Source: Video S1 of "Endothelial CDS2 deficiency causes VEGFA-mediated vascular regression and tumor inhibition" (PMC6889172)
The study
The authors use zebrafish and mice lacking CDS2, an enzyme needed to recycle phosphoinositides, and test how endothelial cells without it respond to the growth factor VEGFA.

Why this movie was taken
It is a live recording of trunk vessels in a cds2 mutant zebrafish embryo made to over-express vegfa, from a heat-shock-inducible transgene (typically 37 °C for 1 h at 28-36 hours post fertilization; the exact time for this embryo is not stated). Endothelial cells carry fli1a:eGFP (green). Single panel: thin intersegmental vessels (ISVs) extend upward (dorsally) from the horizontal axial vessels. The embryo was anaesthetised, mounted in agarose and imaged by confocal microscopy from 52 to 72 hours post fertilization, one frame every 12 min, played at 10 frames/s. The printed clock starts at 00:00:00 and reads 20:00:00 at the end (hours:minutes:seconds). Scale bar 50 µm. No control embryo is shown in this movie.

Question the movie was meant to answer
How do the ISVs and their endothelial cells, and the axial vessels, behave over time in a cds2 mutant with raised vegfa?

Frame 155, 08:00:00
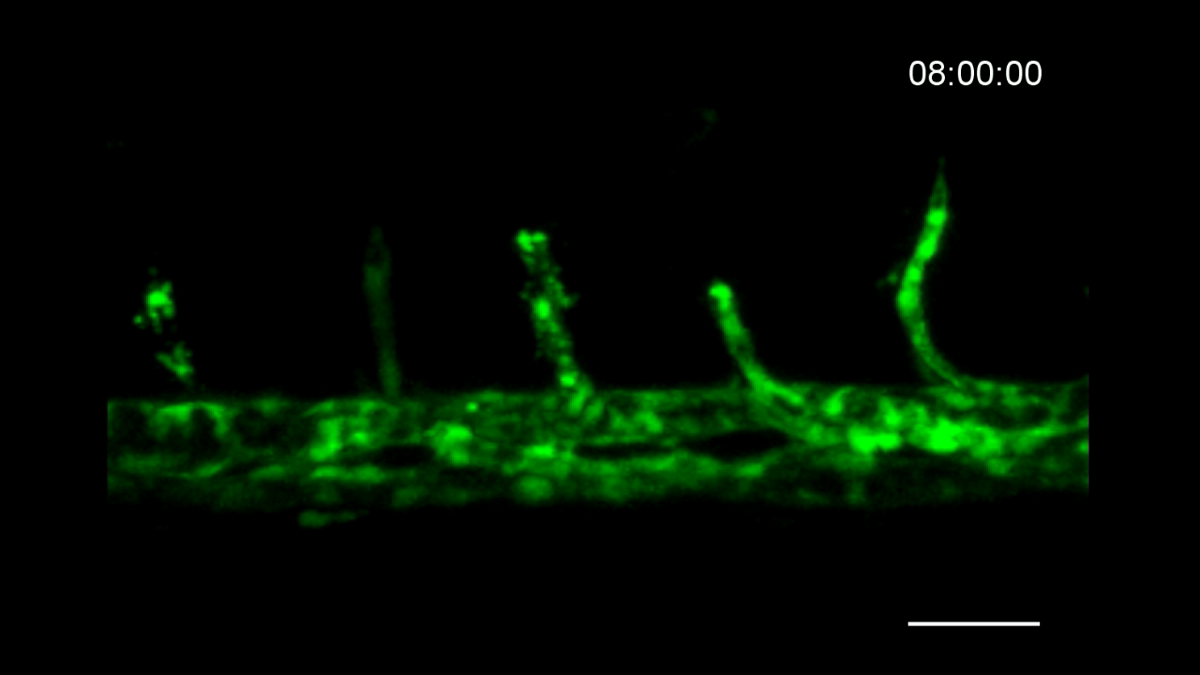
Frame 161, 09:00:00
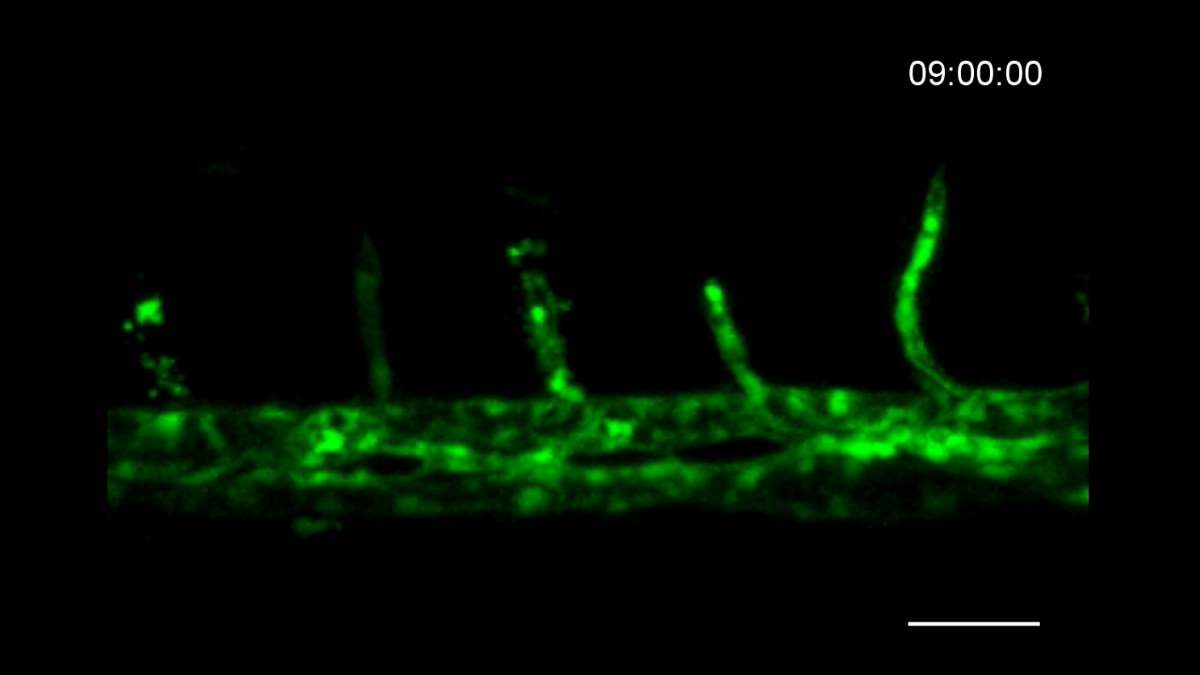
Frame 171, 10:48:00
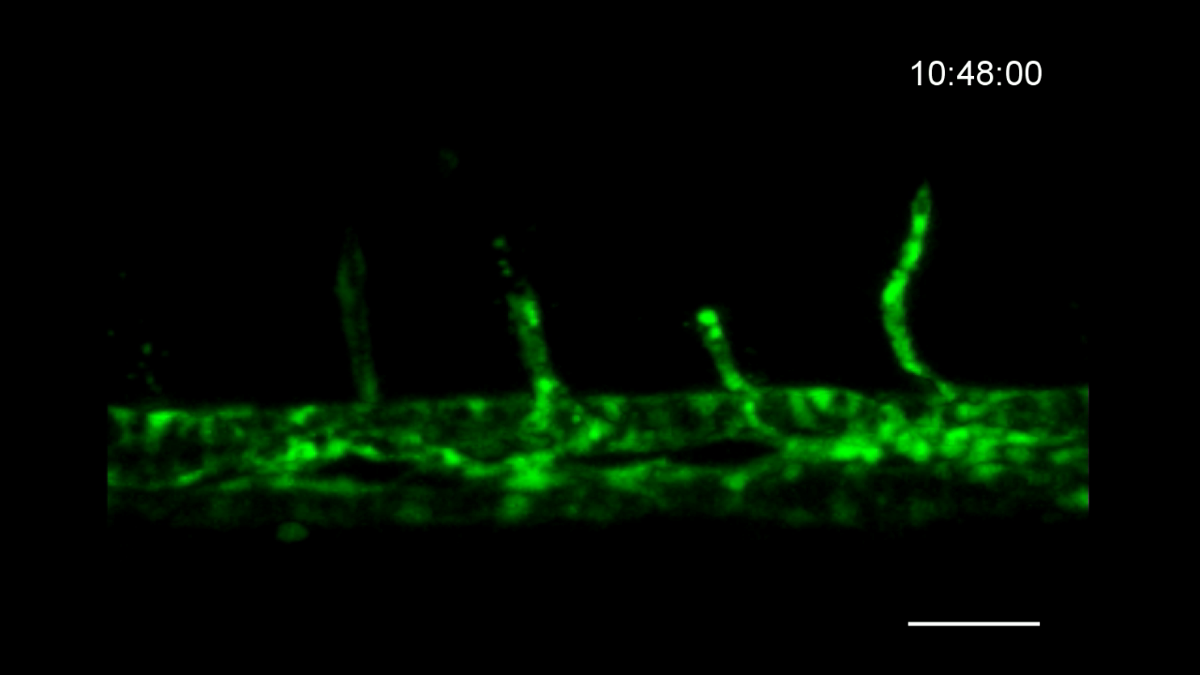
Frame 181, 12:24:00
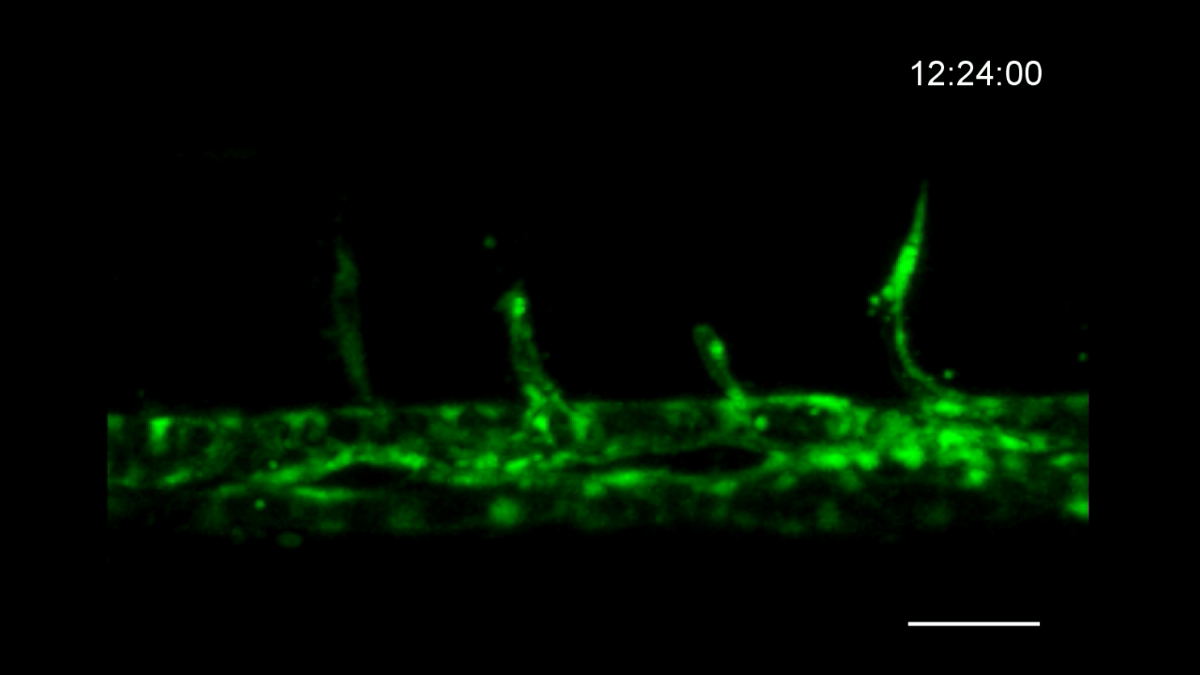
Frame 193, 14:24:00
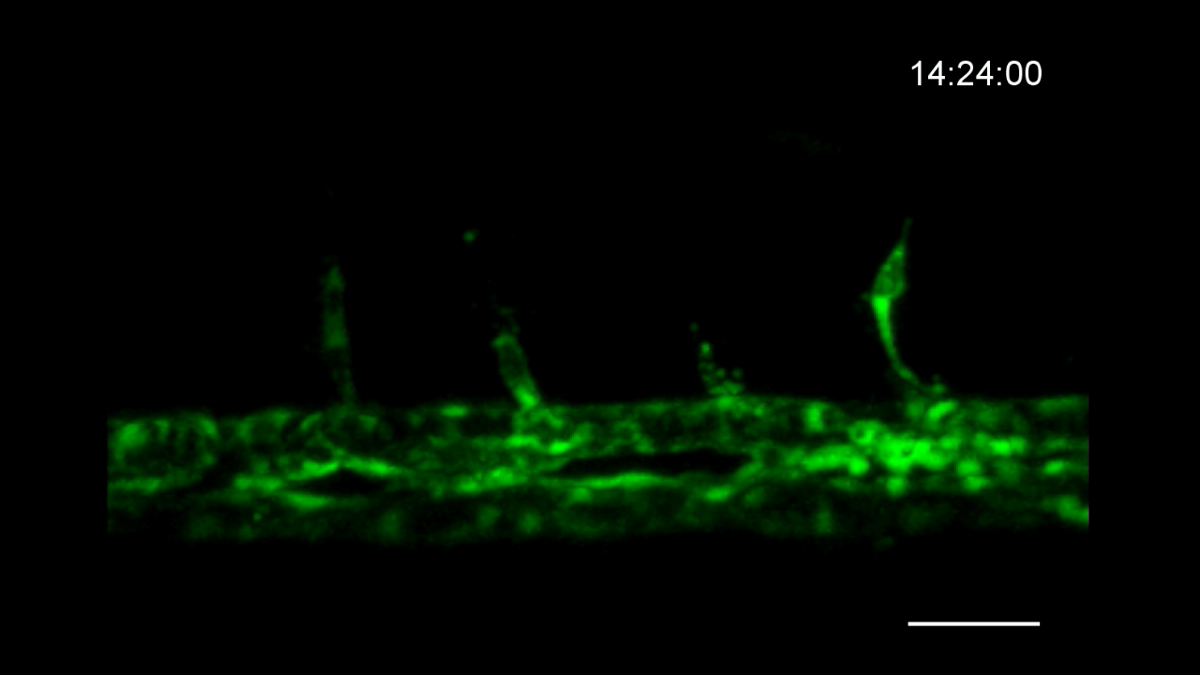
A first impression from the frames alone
ISVs hold their height for hours, then disintegrate within one or a few 12-minute intervals, each at its own time. Seen: the shortest ISV is granular by 07:12. The particle-flanked ISV is a smooth finger at 12:24 and a string of granules by 12:36. The forked ISV's core collapses between 14:48 and 15:00, and the dim spindle breaks by 18:24. Smoothness and stable height do not predict survival. Known: zebrafish ISVs can regress by migration without evident death, so fragmentation in place is a different mode. Inference: each vessel, or each cell, crosses its own survival threshold, perhaps when phosphoinositide-dependent survival signalling runs out. The long plateau and fast failure resemble a switch more than progressive shortening.

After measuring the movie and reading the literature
Mutant vessels shorten, then dying cells burst
In one mutant zebrafish embryo, four of five small trunk vessels broke into pieces within tens of minutes, but at least three of those four had first been shrinking for hours, much as the authors had reported.

What cannot be tested first: these movies contain no death reporter, no phosphoinositide sensor and no matched wild-type time-lapse, so cause and mechanism of each break are untested here. All counts come from five ISVs in one embryo.

The first reader proposed that ISVs hold their height for hours, then disintegrate abruptly in place, each at its own time, like a survival switch.

Abrupt breakdown is real in 4 of 5 ISVs (5 events). The shortest is smooth at 06:36 and granular by 07:00-07:12. The forked one becomes granular at 07:00 and collapses finally between 14:48 and 15:00. The flanked one drops from 27 to 9 um in one interval. The dim one splits by 18:24.

The plateau is real in only 1 of 4. The shortest stayed at 52-53 um; before breaking, the flanked vessel had shrunk from 68 to 29 um and the dim one from 85 to 39; the forked one had also shortened.

'In place' holds clearly for 2 of 5 events. GFP above the axial vessel is conserved at the shortest break (ratio 1.04) and the first forked one (1.01). It is 0.90 for dim, within the tallest vessel's null range, 0.82 for the forked collapse, at the edge, and 0.38 for flanked. The last two show a snap down to a stump that then breaks up.

Timing is not fully independent: two of five events fall on the same frame. Nor is loss all-or-none: the forked vessel lost its top, looked smooth again, and failed eight hours later. My granularity index missed the forked and dim breaks, so those times rest on the eye.

In S2, a cds2 mutant without vegfa over-expression, the upper part of one ISV goes from smooth to separated granules in 36 min while the lower part survives. S4 shows descending nuclei and particles. S3 shows none, but is a weak control.

The authors already report this: 'reverse migration' with cells that 'partially underwent burst', about 65% apoptotic, fragmentation in Fig 1g and TUNEL-positive debris in S1h. PIP3 loss and FOXO1 are linked to regression at end points, not to individual breaks. Apoptosis in single human cells already shows variable delay and fast execution, so no vessel-level switch is needed.

What is left is per-vessel timing and a distinction between fragmentation with GFP kept and snap retraction with GFP lost. It is a small, partly corrective addition to a published event.

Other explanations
1) Vessel-level survival switch from phosphoinositide exhaustion (first reader). The needed test, PIP2/PIP3 per vessel over time, cannot be run on this movie. For: PIP3 is low in cds2 morphant + vegfa endothelium, and pten knockdown partly restores PIP3 and reduces vessel loss (Fig 4); FOXO1 inhibitor reduces it (Fig 6). Against: at least 3 of 4 broken ISVs shortened first; one ISV lost parts 8 h apart; breakage occurs without vegfa over-expression. About 8% as a vessel-level switch; a per-cell threshold stays open and is compatible with the best explanation.
2) Light or mounting damage. Needed test, wild-type sibling eGFP time-lapse at the same dose, is not in the paper's movies. For: 2 of 5 events share 07:00. Against: ISVs are also lost in embryos scored at 76-84 hpf that are not described as time-lapsed, and wild type + vegfa keeps its ISVs (Figs 1d-f, S1e); axial vessels in the same field persist. About 5% as main cause.
3) Fast cell exit leaving retraction debris. For: flanked ratio 0.38, forked 15:00 ratio 0.82, snap to base. Against: ratios 1.04 and 1.01 for shortest and forked 07:00; stumps then granulate. About 40% for the flanked event's first step, 5% as the main account of all five.
4) Imaging artefact (focus, repeats, bleaching). About 2%.

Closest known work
Nearest: PMC6889172 (source, opened): same movie and event, reported as reverse migration plus apoptosis/burst. Left as new: only the per-vessel timing and the GFP-conserved vs GFP-lost distinction, from one embryo.
PMC6031709 (opened in passages): live zebrafish brain pruning, 8 of 55 events with endothelial apoptosis, nuclear fragmentation, apoptotic bodies, active caspase-3. Same mode; differs in wild type and brain.
PMC7058007 (opened in passages): CDS2-deficient zebrafish and human endothelium with extra VEGF; siRNA alone gave no HUVEC apoptosis; no ISV fragmentation passage returned.
PMC3343095 (opened in passages): long variable delay (45 min to 12 h) then 20-25 min execution in human cells.
PMC4401640, PMC4401649 (search summaries only): regression by migration and rearrangement.

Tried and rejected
Height of the roof-connected object fails where an ISV has a dim base, so the top of the largest object was used; it is noisy for dim and for forked after 12 h, and the large one-step falls listed for them in a check are not real breaks. The granularity index did not detect the forked and dim breaks that are visible by eye, so it is not used as a negative. GFP conservation supports in-place breakage for two events and speaks against it for flanked. Clustering in time was not tested: only 5 events. Caspase, PIP sensor, faster imaging and matched wild-type time-lapse cannot be had from these files.

